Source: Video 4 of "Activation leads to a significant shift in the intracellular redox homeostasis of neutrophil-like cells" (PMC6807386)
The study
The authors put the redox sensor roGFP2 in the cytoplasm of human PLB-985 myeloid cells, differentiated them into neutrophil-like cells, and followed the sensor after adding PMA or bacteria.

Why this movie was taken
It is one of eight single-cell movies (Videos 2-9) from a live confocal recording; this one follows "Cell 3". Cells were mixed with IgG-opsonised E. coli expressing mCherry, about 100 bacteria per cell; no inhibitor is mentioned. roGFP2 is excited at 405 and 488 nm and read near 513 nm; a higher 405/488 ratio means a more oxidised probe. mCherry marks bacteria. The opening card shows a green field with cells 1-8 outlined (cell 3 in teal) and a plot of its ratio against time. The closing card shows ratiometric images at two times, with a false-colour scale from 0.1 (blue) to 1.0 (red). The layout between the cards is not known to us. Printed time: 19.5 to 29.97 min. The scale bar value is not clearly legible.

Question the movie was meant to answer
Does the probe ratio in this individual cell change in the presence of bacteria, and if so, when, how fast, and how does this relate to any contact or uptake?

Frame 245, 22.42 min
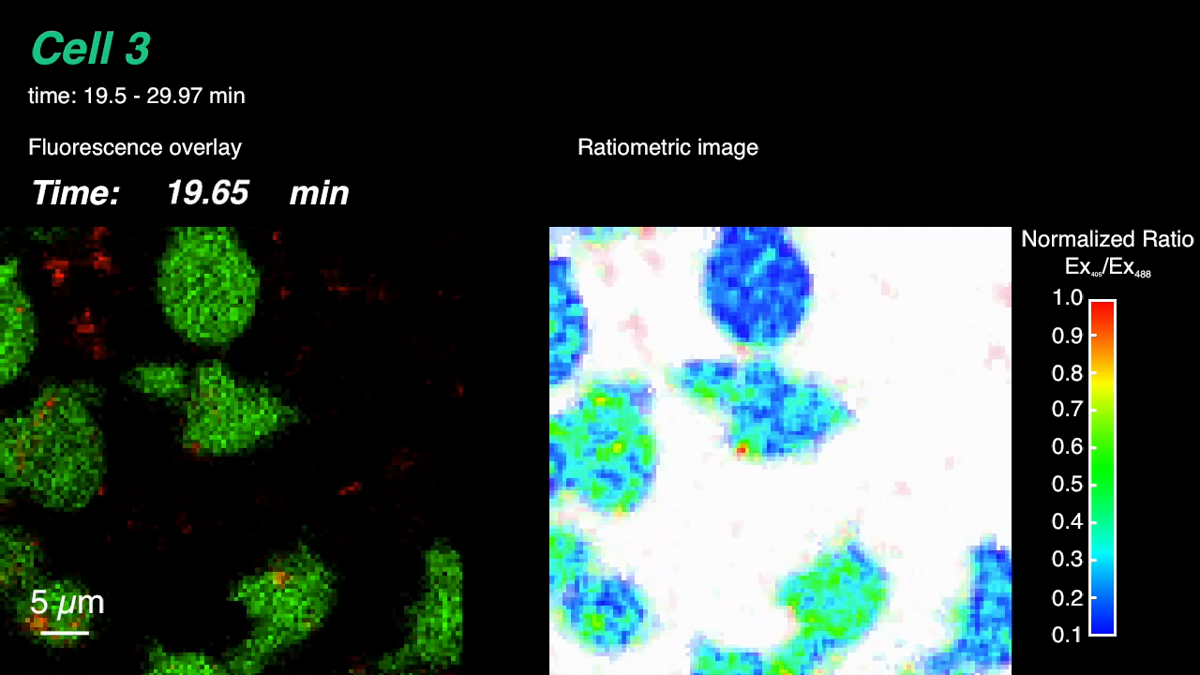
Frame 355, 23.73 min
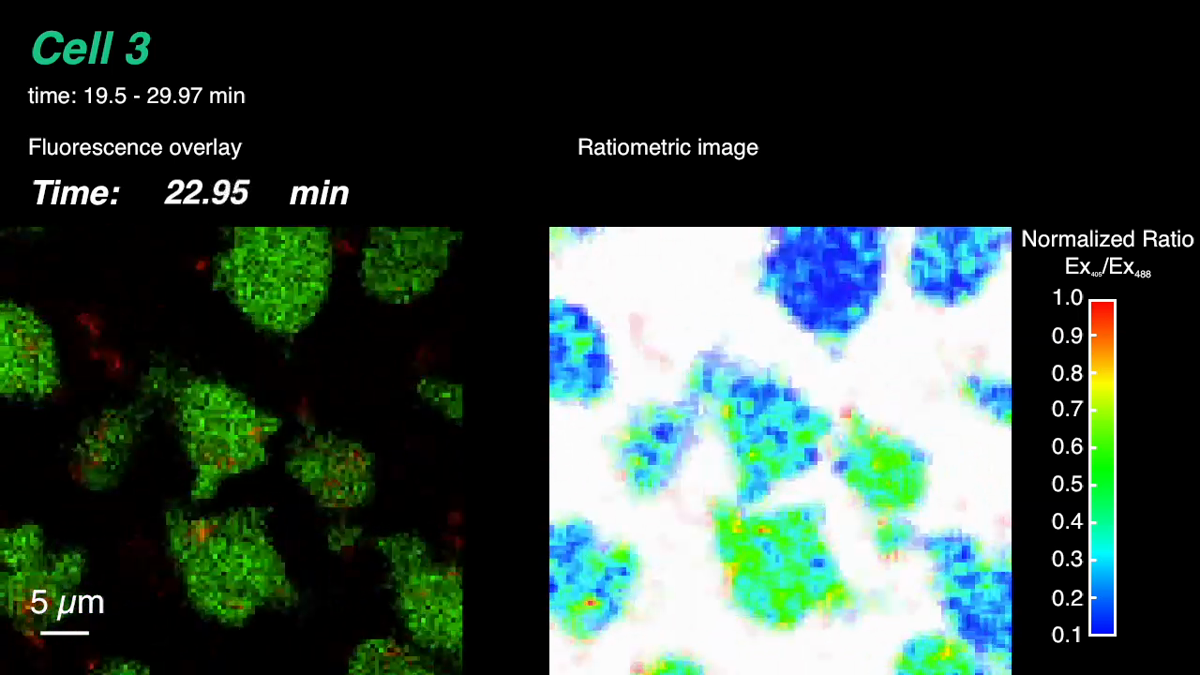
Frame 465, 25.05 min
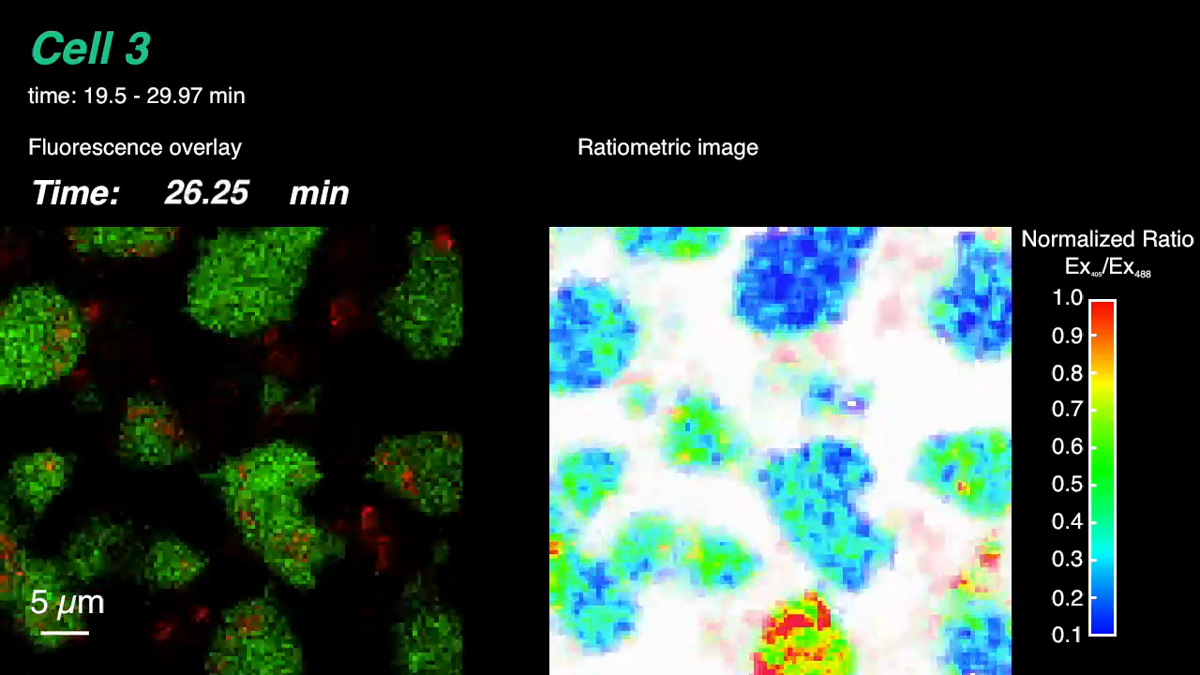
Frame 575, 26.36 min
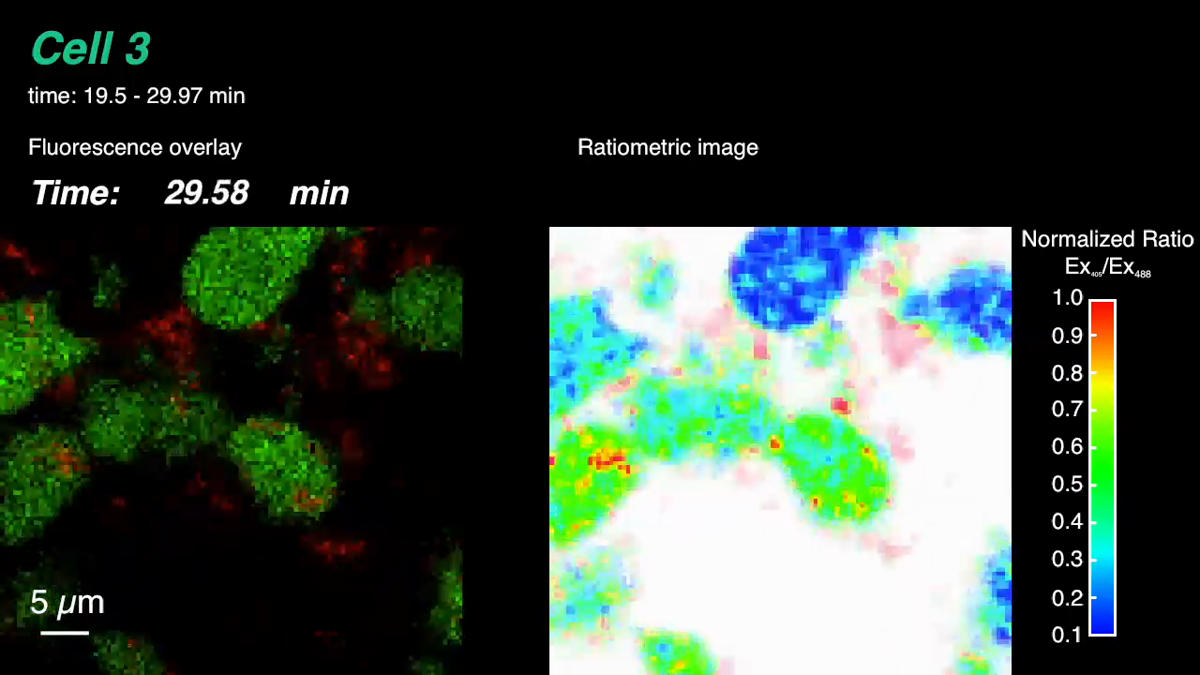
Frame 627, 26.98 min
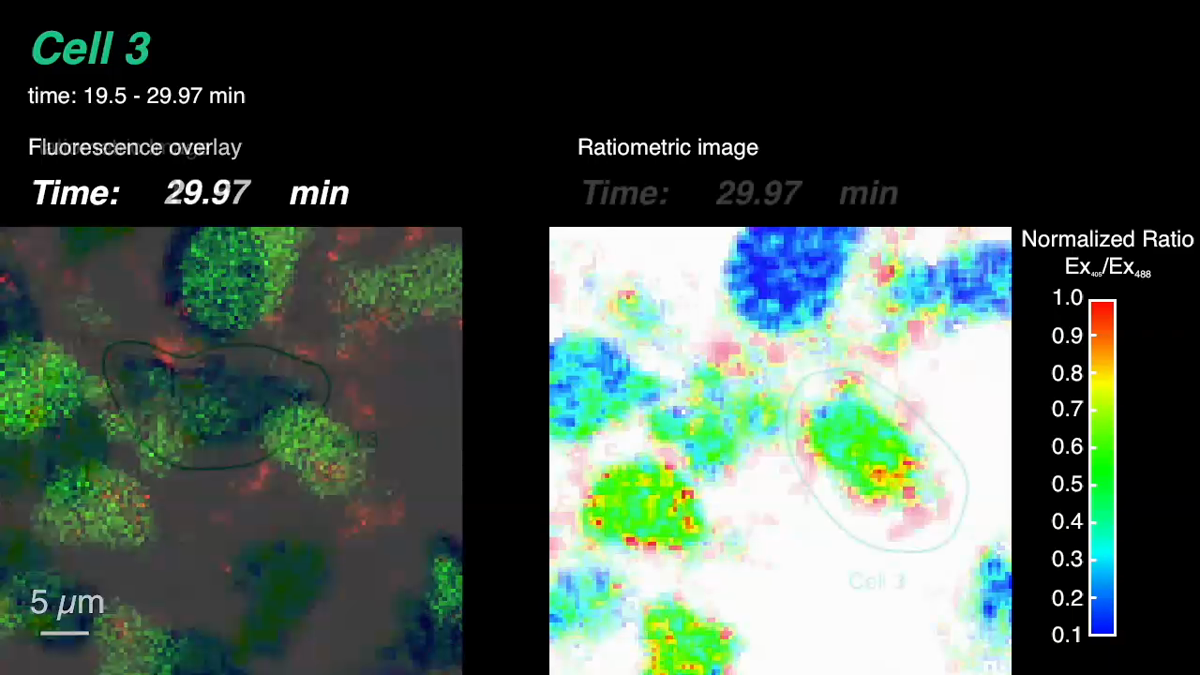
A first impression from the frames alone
The cell that stays reduced shows almost no mCherry inside its outline, while cells with internal specks read higher. Seen: the round neighbour is the brightest roGFP2 cell and holds about 0.17-0.20. In the close-ups its body is essentially free of mCherry specks, even when clumps lie along its margin. Cell 3, the cells beside and below it, and the dim cells it later joins repeatedly carry specks over the body and read about 0.3 to above 0.5. Known: IgG-coated bacteria must engage Fc gamma receptors to trigger phagosomal NOX2. Inference: the round cell may stay reduced because it has not bound or engulfed bacteria, which is simpler than the notes' suggestions of missing NOX2 or strong glutathione reduction. It also suggests the specks are not probe bleed-through, since the brightest cell lacks them. One slice cannot exclude bacteria above or below.

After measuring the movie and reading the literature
Cell without bacteria stays reduced among oxidised neighbours
In a dish where nearly every neutrophil-like cell fills with red bacteria and becomes oxidised, one large round cell with no visible bacteria inside stays reduced for more than an hour, which fits the paper's own statement that cells without bacteria stay reduced.

Neutrophil-like cells were mixed with antibody-coated red E. coli, and a green probe in their cytosol reported oxidation. The reader noticed that a round cell above cell 3 stays reduced and carries no red specks, while speck-bearing cells read higher.

What could not be tested comes first: there is no z-stack, outside-only bacterial stain, maturity marker or later challenge, so whether the cell truly engulfed nothing, and why, is inferred.

The observation is there. The round cell holds a ratio of 0.18 and carries specks above 2% of its interior in 0 of 179 frames; 19 of 19 speck-bearing tracks read above 0.25 with speck pixels masked. Clusters are plain in neighbours, and only fine grain appears in the round cell. A dim right-edge cell is also nearly speck-free and reduced, which argues against an expression artefact.

The full-field movie extends this for the one cell. It stays blue through a stretch at the crop edge, then has the lowest ratio in 110 of 110 tracked frames from 36 to 90 min, among about 20 objects each, and the lowest speck fraction in 87 of 110.

As a rule for all cells the link is weak. The track correlation is 0.40, and 0.34 (p=0.10) without the round cell. Other movies, all crops of the same recording, give mostly modest positive values, one near zero. Worse, late in Video 1 none of 48 other nearly speck-free object-frames read below 0.25. A single slice may miss bacteria; or this cell may be reduced for another reason.

The best reading, about 75%, is that the round cell took up few or no bacteria. Failure to meet them is unlikely, as clumps lie against it in 84 of 179 frames. Its size and round shape suggest poor differentiation: the same laboratory reports that undifferentiated PLB-985 cells take up far fewer bacteria and that differentiation ends the spherical shape. Such a cell could lack both uptake and oxidase, so the reader's preference for 'not engaged' over 'missing NOX2' is not supported.

The finding is already in the source. Its text says the probe was reduced in cells that had not taken up E. coli, and Fig. 3 displays this very cell, red-free in 3A and blue in 3B, without comment in the passages read. What is left is one cell's count and an open question: does a competent bystander resist its neighbours' oxidants? A z-stack, an outside stain, CD11b/CD64 staining and late PMA on the same cell would answer it.

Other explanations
Overlapping, so the figures do not sum to 100%.
1. Cell refractory or poor in NOX2, reduced whatever it contains (about 15% as the sole cause). For: it stays reduced to the end, while other nearly speck-free late objects were oxidised (0 of 48 below 0.25), so lack of visible bacteria alone does not predict a low ratio. Against: it never visibly holds bacteria, so this is untested.
2. Stronger glutathione reduction (about 5%): untested.
3. Expression or background artefact (about 5%). For: brightness and ratio correlate inversely (rho -0.26 to -0.60), partly expected because oxidation lowers 488 signal. Against: its G fell from about 120 to below 25 with the ratio rising only from 0.17 to about 0.23; the dim right-edge cell also reads 0.21-0.22.
4. mCherry inflating the ratio of laden cells (about 3%): masking shifts track medians by at most 0.06, less than the gap for most tracks.
5. Bacteria outside the optical plane (about 10% for a load like the neighbours'): a few cannot be excluded; a heavy load should have appeared over an hour.
6. Dying or swelling cell: possible late (round, large, dim), but it does not explain a low ratio at 20-30 min.

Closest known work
PMC6807386 (source; opened): same statement, same field, same cell in Fig. 3. Left as new: only the per-cell count and the note that this one cell stays reduced while touched by bacteria.
PMC5839695 (nearest other; opened by passages): same cell line, with roGFP2 in the bacteria, not the host. Non-phagocytised bacteria are significantly less oxidised in the same co-culture; undifferentiated cells take up far fewer bacteria. No host-cytosol comparison of laden and empty cells in the passages read.
PMC8730815 (opened by passages): undifferentiated PLB-985 show limited phagocytosis; about 22-26% of conidia are engulfed by differentiated cells. No host redox probe in the passages read.
PMC7751761 (search abstract only): NOX2 in PLB-985; not opened.

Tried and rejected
A plain red threshold was dropped because green bleed pushed bright cells towards it; replaced by red minus 0.24 x green. 'Every speck-free cell is reduced' was tried and failed: at 25-60 min in Video 1 speck-free slices had medians of 0.33-0.71 except 0.28 at 45-50 min; late nearly speck-free objects other than the round cell read below 0.25 in 0 of 48. 'Every laden cell is oxidised' failed late too: of 67 other objects below 0.30, 47 had speck fraction above 0.3. Cell 7 middle third gave partial rho -0.01. Objects repeat the same cells across frames, so no p-values are given for pooled objects; the track p-values are only indicative. The Video 1 track before about 15 min jumps between cells and was not used; after 90 min it is dim and was lowest in ratio in 11 of 16 frames. An earlier draft said masking moved ratios by 0.03 or less; the maximum is 0.06.

